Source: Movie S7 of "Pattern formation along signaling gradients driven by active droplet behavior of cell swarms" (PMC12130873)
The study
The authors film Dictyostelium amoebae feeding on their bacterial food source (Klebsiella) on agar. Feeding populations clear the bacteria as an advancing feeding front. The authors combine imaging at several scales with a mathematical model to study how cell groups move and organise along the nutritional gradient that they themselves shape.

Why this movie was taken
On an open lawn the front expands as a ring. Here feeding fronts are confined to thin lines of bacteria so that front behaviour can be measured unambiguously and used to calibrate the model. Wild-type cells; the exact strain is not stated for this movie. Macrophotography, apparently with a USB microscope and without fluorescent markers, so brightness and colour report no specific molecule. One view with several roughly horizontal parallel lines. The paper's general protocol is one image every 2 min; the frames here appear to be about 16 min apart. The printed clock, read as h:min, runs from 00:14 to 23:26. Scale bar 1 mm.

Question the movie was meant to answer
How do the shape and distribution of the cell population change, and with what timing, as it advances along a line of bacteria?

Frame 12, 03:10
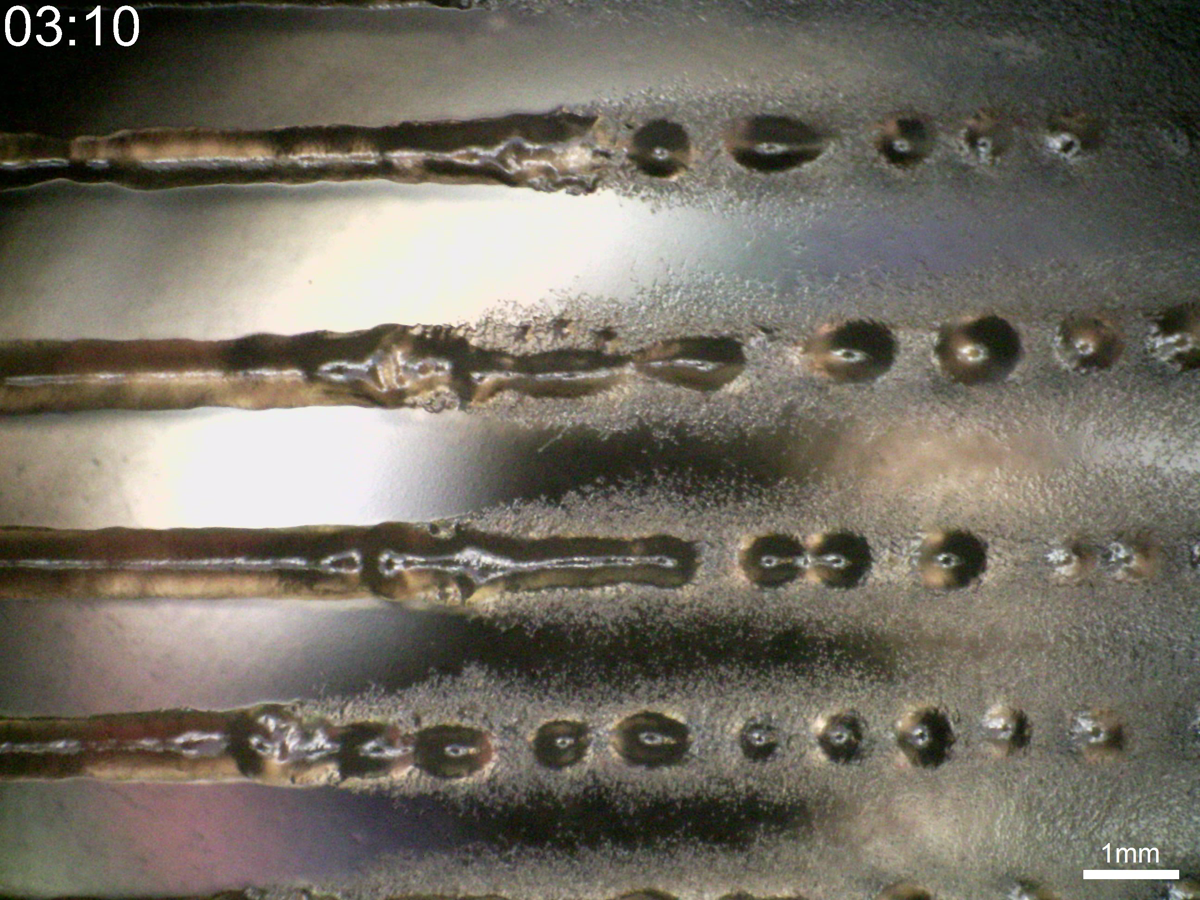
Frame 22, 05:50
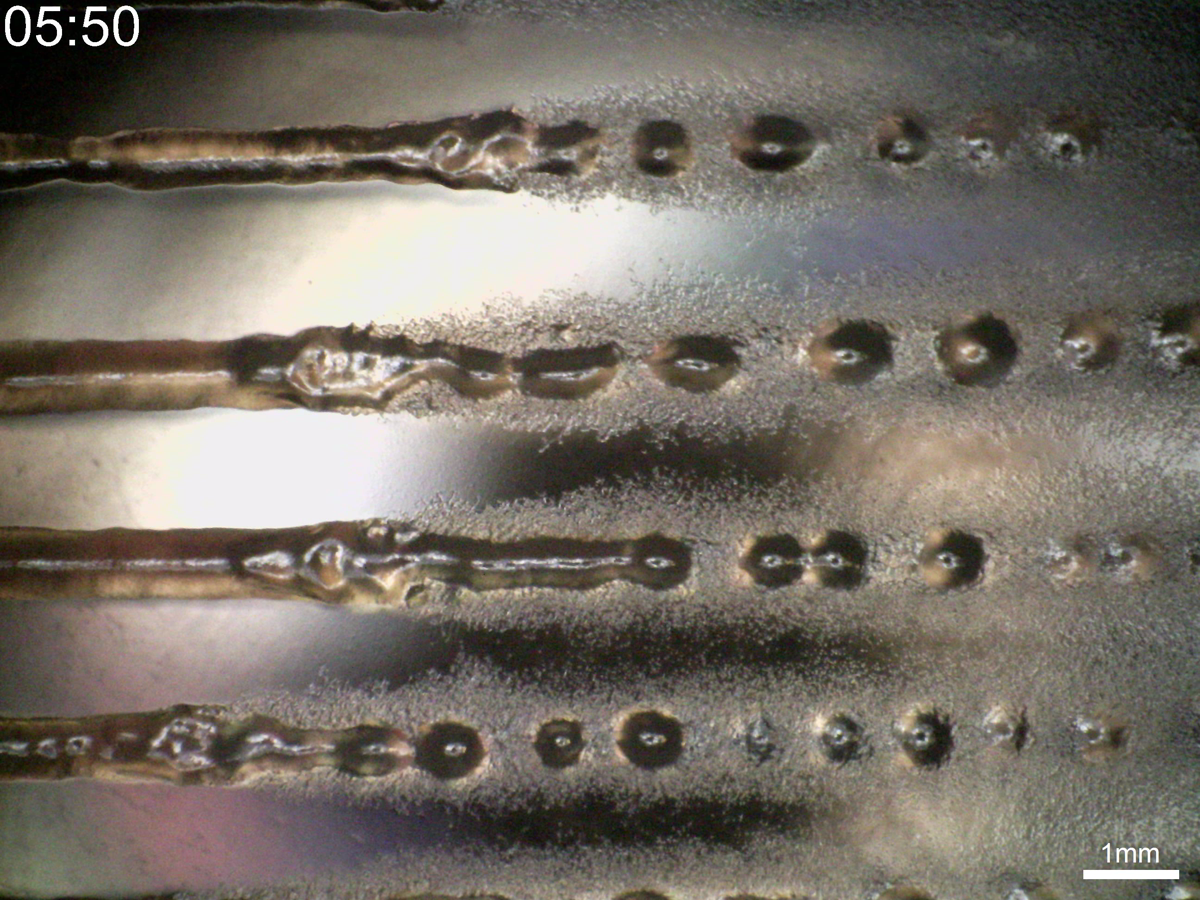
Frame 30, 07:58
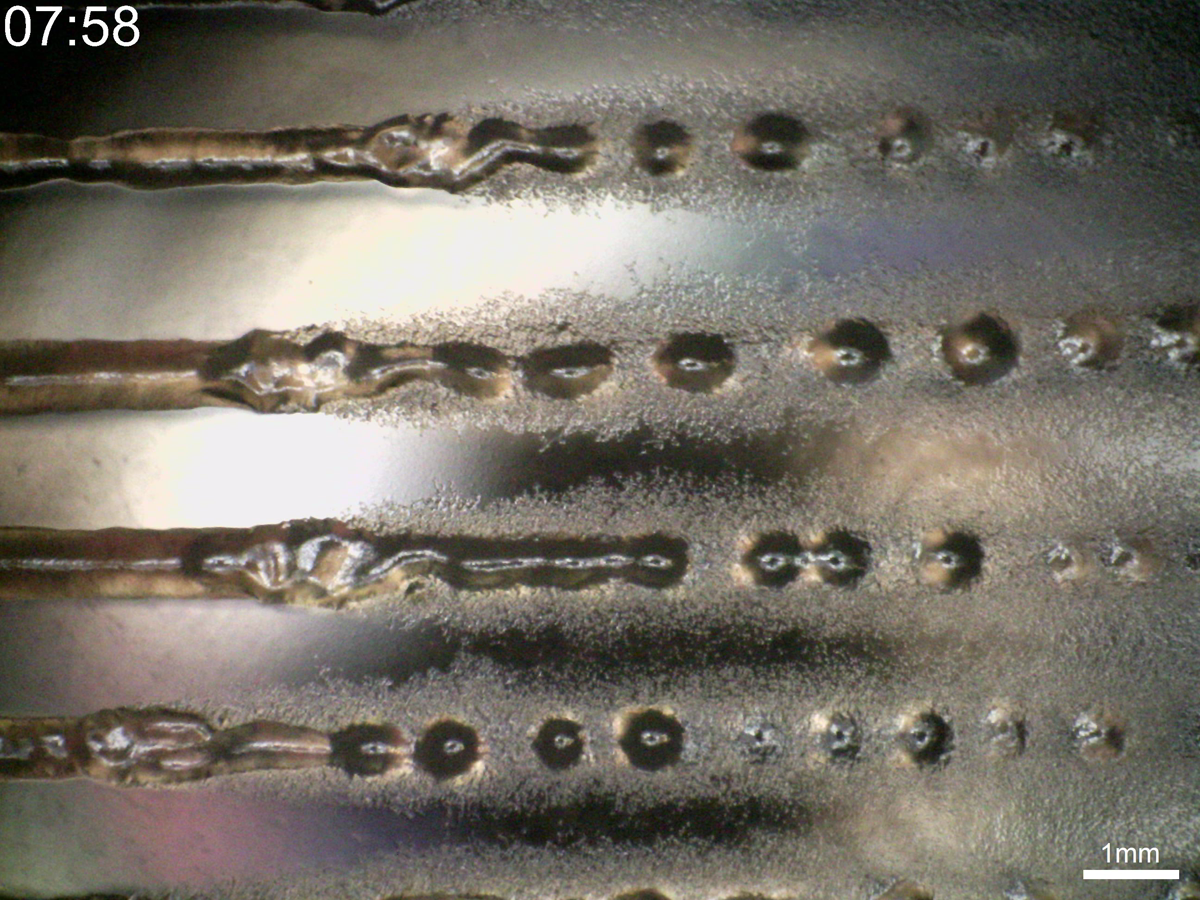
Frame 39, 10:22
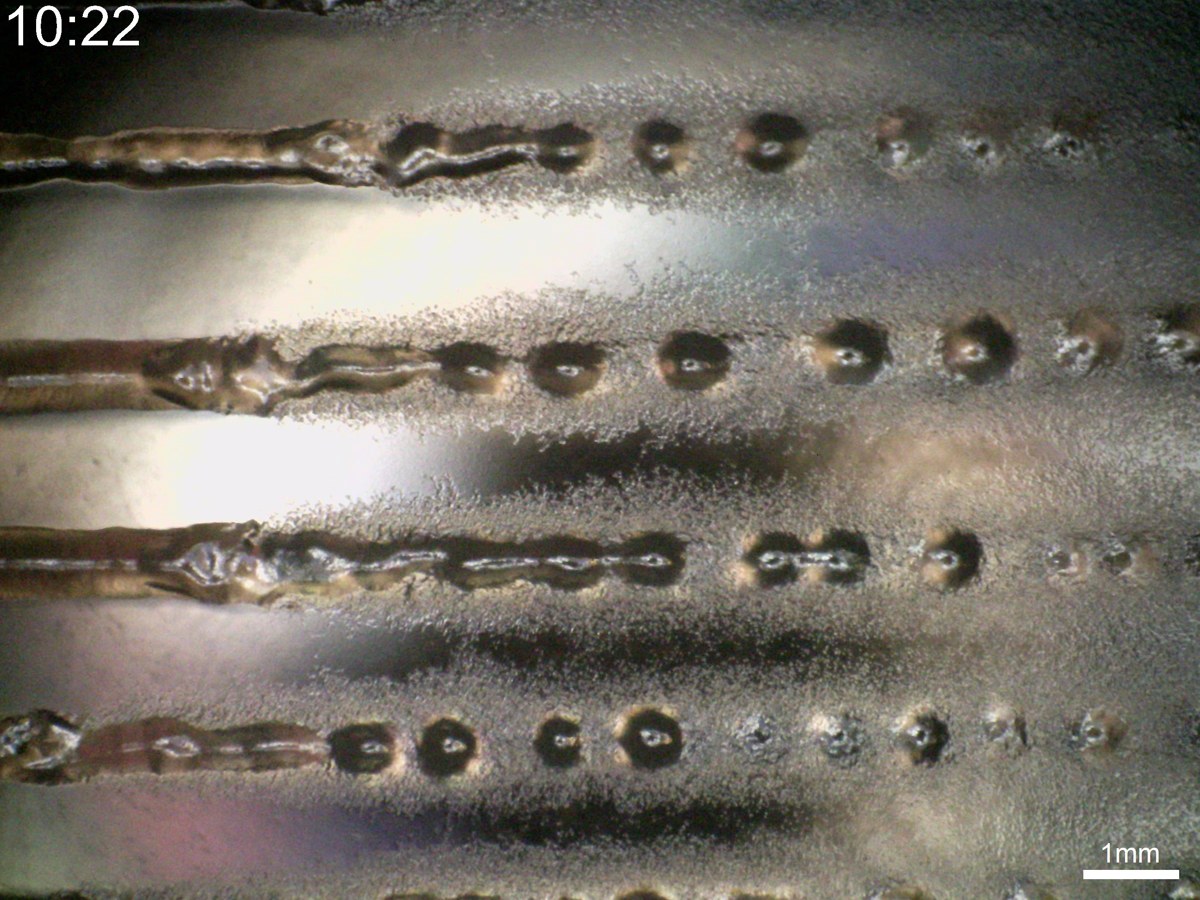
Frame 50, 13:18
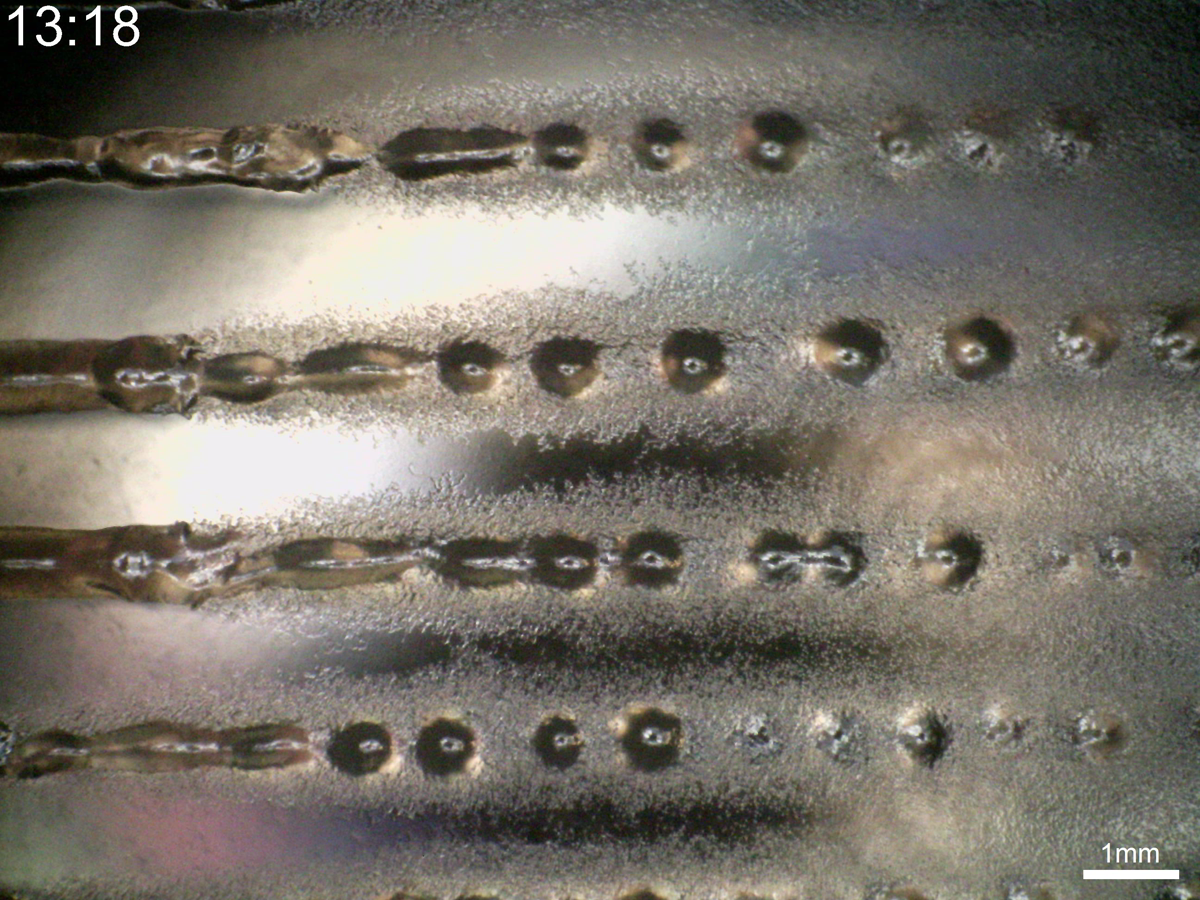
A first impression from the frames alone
Stranded tails bead in place into a loosely regular row of nearly stationary islands. Seen: tails behind the swellings become scalloped, neck and separate while lobe centres barely move. Islands end roughly 0.8-1.5 mm apart on every line. Parts already separated from the swelling keep necking (top-line strand after about 20:46), so a pulling front is not required. Inference: a cohesive column of cells breaks up as a liquid thread or film would, so a one-dimensional feeding population turns into a spaced series of groups without visible aggregation streams. Adhesion, cortical tension and the fluid film cannot be separated here.

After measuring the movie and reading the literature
Stranded amoeba trails bead up into rows
On all four lines filmed, trails of amoebae left behind a feeding front neck and split almost in place into rounded clumps about 1.1 mm apart, which the source paper already shows and links to liquid-like surface tension.

When Dictyostelium feeds along a line of bacteria, the bulk of the cells advances as a swelling and leaves cells behind. The first reader saw the tails break up in place into spaced islands. This holds on 4 of 4 lines: island traces are near-vertical behind the moving swelling, stage drift is about a pixel, and two cleanly tracked islands shift by 0.05 mm or less in 12 h. Across 37 intervals spacing is 1.10 +/- 0.24 mm, range 0.64-1.63, so the row is loosely regular.

The reader's claim that a pulling front is not required is clear in only one case here, a line 4 dumbbell already free in frame 1 that becomes two clumps by about frame 13. A second, on line 1, is uncertain in order. Movie S2 adds one strand. Most cuts happen in tails not yet clearly free.

The mechanism is less secure than the observation, and one test came out against the reader's analogy. Spacing is about 1.8-2 strand widths in the two strands measured, below the 3.1-width cutoff of a free liquid cylinder. A strand on agar is a different geometry, so surface tension survives as an idea, but a simple liquid-thread instability is not supported. Width scaling could not be tested, the streak-template test failed, and no cells are resolved. I favour cohesive retraction and rounding, with active movement possibly helping (about 60 %). Retracting ends and rounding lobes support it, and similar clumps in fronts without cAMP signalling argue against developmental aggregation.

Most of this is in the source paper. SI Fig. S7 shows what looks like line 2 of this movie and plots spacing, 1.25 +/- 0.35 mm. The text and Fig. 1 describe elongation, pinching and rounding, with surface tension and pearling. Fig. 4A simulates trails shedding from the rear, and SI Fig. S1C shows a detached clump dividing.

What remains is the timing of individual cuts, which I did not find in the paper; its 4.35 h is speed divided by spacing. On line 3 three cuts fall within about 1.6 h at half contrast, at most about 3.7 h over all thresholds, and line 4 has two close pairs, while lines 1 and 2 show no such bunching or are too uncertain. That is 2 of 4 lines in one movie, a lead and not a finding. Timing cuts on many lines of different width would settle it.

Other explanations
1. Front-driven shedding (front cells keep moving, rear stops): set in motion every tail here, as in the paper's model, but alone does not explain 1 clear split after detachment. Probability that it alone suffices 0.15.
2. Active gathering: cells crawl out of necks into lobes. Not excluded, since no cells are resolved here; the short spacing (about 2 widths) leaves room for it. Probability as the main driver 0.15.
3. Template in the streak: the streak ahead of line 2 looks straight by eye, the measurement failed. 0.06.
4. cAMP aggregation: no streams into lobes seen; acaA- fronts leave similar clumps. 0.04.
5. Water film on the agar pulling cells together: indistinguishable from cohesion in this movie; counted inside the best explanation.

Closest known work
PMC12130873 (source, opened): same movie, same row of clumps, same spacing statistic, same liquid-like account, and one detached clump dividing. It differs in giving an average shedding rate rather than the times of individual cuts. Left as new: only cut timing on the lines.
PMC8046813 (opened in passages): a liquid filament on a solid surface breaks into a string of droplets; same geometry of outcome, but passive liquid in a ring and about 100 ms dewetting. Its quoted free-cylinder wavelengths exceed the spacing/width seen here.
PMC4490368 (search result only): slip and Plateau-Rayleigh breakup on a fibre; passive liquid.
PMC10008632 (search result only): muscle cell sheets forming 3D clusters by contraction.
PMC6592521 (search result only): Dictyostelium developmental streams and aggregate size; a starved stage, not feeding trails.

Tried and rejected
Streak-edge test: the edge finder jumped, discarded. Automatic island edges fail where lines are joined or dim; only clean tracks are quoted. Line 3 gap at x 250-268 shifts from frame 49 to 71 with threshold, dropped. Line 2 gap at x 285-315 shifts from 31 to 62 and line 4 gap at x 588-612 from 31 to 79, so neither is used for order; the latter is read by eye from the stills. Control columns at three round line 3 islands do not cross, but a fourth at x 310-350, where a strand was still forming, does fluctuate. Bunching is not seen on lines 1 and 2. The passive free-cylinder wavelength test came out against a simple liquid-thread reading. Absolute sizes in Movie S2 were not used: its inset bar reads 500 um while Fig. S1C, apparently the same field, carries 1 mm.

